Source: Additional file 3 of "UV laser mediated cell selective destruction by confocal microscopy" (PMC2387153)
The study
The authors set up a method to destroy chosen cells with the UV laser (351 and 364 nm) of a confocal microscope, and test it on glial and epithelial cells in the wings of living Drosophila pupae and on cultured cells.

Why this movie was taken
It is a control for the UV experiments. A glial cell in a living pupal wing was targeted with a strong 488 nm beam, the wavelength used to excite GFP, instead of UV. Genotype repo-gal4, UAS-ncGFP: glial cells carry GFP in nucleus and cytoplasm. Colour shows GFP intensity, from blue (background) to red (high). Single panel. The matching figure calls the targeted cell distal (d) and a non-targeted one proximal (p); which is which in these frames is not certain. The pupa was kept at about 25°C. The opening title card gives a 3 min frame interval and 1 h 10 min total length; some movie frames are repeats. No scale is given for the movie.

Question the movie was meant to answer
What happens to the GFP signal and behaviour of a glial cell after strong 488 nm bleaching, compared with non-targeted glia?

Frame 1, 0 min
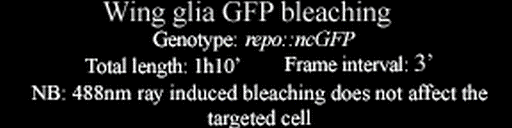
The glia in this pupal wing belong to the peripheral nervous system. In other work, they arise from sensory organ lineages and migrate as a connected chain along sensory axons toward the wing base and CNS, ensheathing the axons (PMC5114015). Here repo-gal4 drives GFP in the nucleus and cytoplasm of the glia, so the signal reports how much fluorescent GFP each cell holds and outlines its body; axons and epithelium are unlabelled.

The experiment separates loss of fluorescence from loss of the cell. Strong 488 nm light is absorbed by the GFP chromophore and destroys it, probably with little other damage because the protein barrel shields the chromophore, though some reactive oxygen could escape. A surviving glial cell should keep its shape and motility and slowly brighten as it makes and matures new GFP. Some bleached GFP only enters a reversible dark state, but in other cells it returns within seconds (PMC4169462), faster than the 3 min interval here; the rest is lost for good. GFP is also too large to refill the cell through gap junctions. A dying cell should instead round up, fragment or stay dark. Non-targeted glia control for imaging fade and normal movement.

No tissue is visible yet, only the title card, so the state of the glia is unknown. Its statement that bleaching does not affect the targeted cell is the authors' conclusion, which the coming frames must support.

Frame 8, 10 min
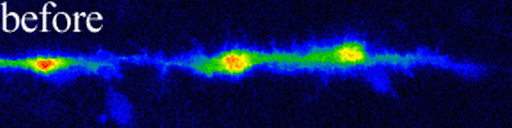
Before bleaching, three wing glia form a chain, stretched along one line that is probably the unlabelled axon bundle they ensheathe. Each has one strong GFP peak, most likely the nucleus and the thick cytoplasm around it. The signal falls off into thin processes, which hold less GFP per unit area. The second and third cells are joined by a broad, well-filled stretch of cytoplasm, so their processes probably overlap. Only a thin, weak bridge links the second cell to the first. Beyond the third cell the signal tapers to a fine end, and short side extensions suggest protrusive cells, although one still image cannot show movement.

All three cells look elongated and intact, with no rounding or fragments, and their peaks are similar. This is the baseline: any later sharp drop confined to one cell would point to the 488 nm beam rather than low expression. The faint patches off the chain cannot be assigned to a cell.

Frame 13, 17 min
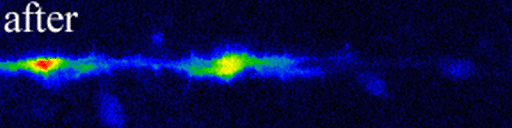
The 488 nm beam has emptied the third glial cell, the one at the end of the chain, of nearly all its fluorescent GFP, leaving only a trace along its former outline. Its nucleus and processes darkened together, as expected if soluble GFP diffuses through the cell and is bleached as it passes the beam, though direct exposure of the processes is possible. The first cell keeps its peak, so general imaging fade cannot explain the loss. The second dims slightly, perhaps from stray light or a focus shift.

The broad stretch between cells two and three now ends partway, in a forked tip belonging to the second cell. This supports overlapping processes from separate cells rather than shared cytoplasm. The side patch beneath the third cell and a spot near its former tip persist, so, correcting my earlier reading, these are probably not its extensions.

Darkness alone does not show death: no bright rounding or fragments appear, but the cell's shape is now largely unreadable. Returning signal will be the test.

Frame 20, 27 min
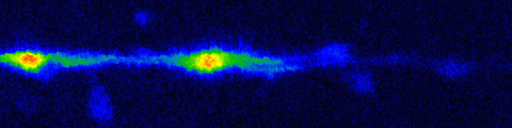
The bleached third glial cell is beginning to regain fluorescent GFP. A weak trace just beyond the second cell's tip becomes a distinct patch by 24 to 27 min, and a faint process beyond it is just readable along the chain. The patch is probably its nucleus and thick cytoplasm, which would show first because they hold the most GFP per unit area. The nearby side patch also brightens in the first step, so focus may add to the earliest rise, but it then dims while the third cell keeps brightening. Nor does the second cell lose GFP: its peak recovers to near the first cell's, which argues against transfer and suggests its earlier dip was mostly focus.

These images are 3 min apart by the title card, so the return takes about 9 min. That is too slow for GFP leaving a reversible dark state, which takes seconds in other cells (PMC4169462). The likeliest source is maturation of GFP already made but not yet fluorescent, joined by new synthesis. Both favour a living cell, though the signal is too weak to exclude damage or rounding.

The chain and off-chain patches shift together, so this is mostly tissue or stage drift; glial migration cannot be claimed.

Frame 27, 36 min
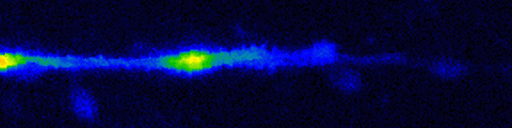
The bleached third cell keeps regaining fluorescent GFP, but more slowly than in the first images after bleaching, and enough now fills it to reveal a shape. Its body, which the authors mark as the reappearing cell, is barely brighter than at 27 min, but the dark gap toward the second cell has filled with a continuous weak band, and a thin process remains traceable beyond the body. An elongated cell with processes on both sides argues against rounding or fragmentation. The band is probably the cell's own process refilling with new GFP by diffusion, although the second cell's tip may have extended into the gap.

The second cell's peak dims again, but the off-chain patches and the background dim with it, so focus or imaging fade explains this better than GFP passing to its neighbour. The third cell holds its brightness while everything around it dims, so its true gain is probably larger than it looks.

Cells two and three move roughly with the off-chain patches, so drift still dominates. The first cell may be pulling slightly farther from the second, but it is leaving the field, so its migration is uncertain.

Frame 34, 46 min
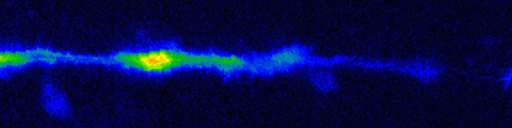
The bleached third glial cell keeps restocking its fluorescent GFP: its body brightens gradually and the thin process beyond it becomes traceable along most of its length, still far below the second cell. The patch beneath it also brightens after 36 min, so focus adds to this rise; but since 27 min the patch has gained nothing overall, while the third cell has brightened by well over a third. This favours continuing GFP synthesis and maturation in a living, elongated cell. The refilled process now reaches the spot I had judged separate from this cell at 17 min; it could be the cell's end, or a neighbour's contact, since it survived bleaching.

The second cell's peak recovers, so its 36 min dip was probably focus rather than lasting fade or GFP loss.

Drift no longer explains everything. Until 43 min the second and third cells keep nearly constant positions against the off-chain patches, which stay almost equally spaced. After 43 min both cell bodies step together toward the first cell, the third by about a third of its body length. The chain has therefore moved or contracted along its track in one short step, which is not yet evidence of sustained migration; the patches are imperfect landmarks and a nucleus can shift within its cell.

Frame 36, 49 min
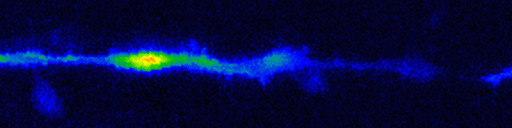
The bleached third glial cell is remodelling its edge, as a living glial cell would. By 48 min it carries a short pointed protrusion on the side facing the second cell, still present at 49 min; this is probably actin-driven, although the overlapping second-cell process could own it. GFP in the third cell's body does not clearly rise, and its distal process looks fainter, so recovery has slowed or is hidden by focus.

The second cell's GFP-rich process shortens toward its own body, leaving a weaker band between the cells. It is probably retracting or thinning, though a tilt out of focus could do the same.

Most displacement is again shared with the off-chain patches. The third cell's body briefly gains on its neighbouring patch and then loses most of that gain, which weakens my 46 min case for migration. Beyond the chain's end, another GFP-positive process enters and moves toward the chain faster than the drift, probably an untargeted glial cell advancing.

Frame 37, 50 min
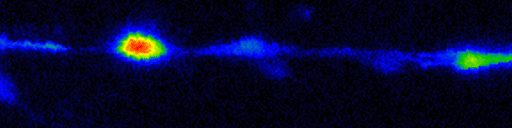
The second glial cell, which was not targeted, has drawn in: its GFP-rich process toward the bleached cell is gone, its link to the first cell has thinned to a trace, and its body is compact, rounder and brighter, as if its cytoplasm had gathered into a thicker body. This continues the shortening seen at 49 min and could be retraction or rounding before division, though no division is visible. The off-chain patches jump several times farther than in any earlier step, and the background darkens, so a gap in the recording or a recentred, refocused view probably exaggerates the speed. The two chain cells shift less than the patches, so relative to the tissue both bodies have moved back, away from the first cell, undoing most of the step I described at 46 min.

With that process withdrawn, a weak band still tapers from the bleached third cell toward the second, supporting my 36 min view that this is its own process. The third cell stays dim and elongated; its pointed protrusion is no longer visible, so it was transient or out of focus.

Beyond it, the new process proves to belong to a GFP-rich glial cell, whose forked leading end now reaches the spot near the third cell's tip. It advances even allowing for the shared shift, probably joining the chain.

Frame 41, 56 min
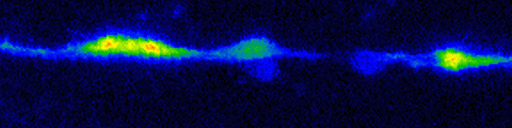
The second glial cell, which was not targeted, has divided. Its compact, bright body at 50 min is replaced by two round, similarly bright bodies at 52 min, joined by only a faint bridge. This settles my earlier choice in favour of mitotic rounding over plain retraction. Division runs along the chain, so both daughters stay on the presumed axon track. From 53 min they flatten against each other and send processes outward, rejoining the first cell and the third by about 55 to 56 min. Their peaks fall as they respread, but their summed signal does not, so the cytoplasm is thinning rather than losing GFP.

The bleached third cell brightens clearly, consistent with continued GFP production. However, its side patch and the advancing fourth cell also brighten, so focus contributes. Its distal process shortens or fades, so gathering cytoplasm may add to the rise. Meanwhile its body moves against the drift, shifting about half a body length past the side patch toward the fourth cell, as if the cytoplasm gathers toward that end. This shift helps close the distance to the fourth cell, which itself moves almost equally with the off-chain patch near it, so the fourth cell's own migration is less certain here.

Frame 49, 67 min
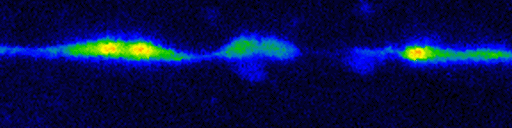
The bleached third glial cell has divided, the strongest evidence so far that 488 nm bleaching left it functional. Its process away from the second cell shortens by 57 min, and by 60 min two rounded, similarly dim bodies lie along the chain with a narrow gap between them, as the authors mark. This supports my 56 min guess that gathering cytoplasm added to its brightening. Spindle and chromosomes are unlabelled, but two equal bodies that then respread fit mitosis rather than fragmentation.

Splitting the cytoplasm halves each daughter's GFP without diluting it, so both stay near the mother's brightness, still below the untargeted glia. By 67 min the daughters flatten against each other, and one keeps a thin link to the second cell's progeny, which remain elongated together.

The fourth cell's bright body advances toward the chain well beyond the shift of the nearby patch, trailing a long process. This makes real migration likely, although its nucleus may be moving within the cell.

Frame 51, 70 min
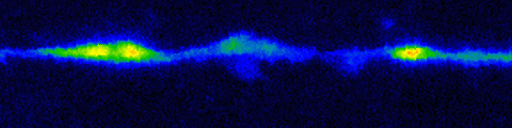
The bleached cell's daughters are now rebuilding the chain, as glia do when they respread after mitosis. From 67 to 69 min the notch between them fades and their bodies flatten. One daughter thickens its link to the second cell's progeny, while the other sends a tapering process toward the fourth cell. The fourth cell extends a faint leading process the opposite way, more than the shared drift explains, and by 70 min the two tips almost meet. Contact is likely but not resolved. The fourth cell's bright body no longer gains on the nearby patch, so its advance has paused while its leading edge explores.

The daughters' slight dimming probably reflects cytoplasm spreading into processes, not GFP loss. They remain dimmer than untargeted glia, so GFP recovery is incomplete.

In this movie, strong 488 nm light removed fluorescence without preventing GFP recovery, division or process regrowth. Subtle or later damage, and normal migration, remain untested by these 70 min.

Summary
Peripheral glia of the pupal wing form a chain, presumably along sensory axons, linked by long overlapping processes. GFP fills each nucleus and cytoplasm, so it reports both cell shape and fluorescent GFP content. At 10 min three similarly bright, elongated cells are present. By 17 min the third has lost almost all its signal, while its neighbours keep theirs. From 24–27 min its body reappears, at first quickly and then more slowly, and by 46 min its processes are traceable, most simply through maturation of existing GFP plus new synthesis. Meanwhile the untargeted second cell draws in its process (49–50 min), rounds, and divides by 52 min; its daughters respread by 56 min. The bleached cell follows, appearing as two rounded bodies by 60 min that flatten together by 67 min. A fourth, GFP-rich cell approaches from beyond the chain's end, and by 70 min its leading process nearly meets one of the bleached cell's daughters. Against the tissue, the second and third cell bodies step toward the first cell after 43 min and then back, so they show no sustained migration. These times are positions in the movie; because some images are held, durations are better counted in distinct images, 3 min apart by the title card.

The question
Strong 488 nm light removes the targeted glial cell's fluorescence, but the cell survives for the rest of the movie. GFP returns slowly and incompletely: the cell is faint at 27 min, clearer at 46 and 56 min (focus adds to the last rise), and its daughters remain dimmer than untargeted glia at 70 min. It keeps an elongated shape, divides by 60 min and regrows processes, much as its untargeted neighbour does. In the authors' companion movie, by contrast, a glial cell given mild UV prunes its processes, sheds fragments, rounds up and never respreads. The 488 nm movie answers clearly for survival, partial GFP recovery and division, and only partly for normal behaviour: drift, focus changes and a probable gap in the recording near 50 min limit judgement of migration, only one cell was bleached, and later damage would be missed. That the two bodies are mitotic daughters rests on shape.

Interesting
1. Adjacent glia divide six images apart, about 18 min at the stated interval. They could share a lineage or a local mitotic cue, or this could be chance. Confidence in a link is low. Lineage tracing and cell-cycle reporters across many wings would test it.

2. Both divisions run along the chain, and the daughters quickly re-establish links with their neighbours. Axon contact or cell shape may orient the spindle, keeping the daughters on the track. I am fairly sure of the orientation, unsure of its cause. Spindle and axon markers, with perturbed adhesion or severed axons, would test it.

3. The fourth cell approaches the bleached cell's daughters, and by 70 min the tips of their facing processes nearly meet. These glia may find the chain through exploratory contact, or simply follow the same axons. I am moderately sure of the approach, not of contact or attraction. Differently labelled membranes, an axon marker as drift reference, and removal of the chain's end cell would test it.

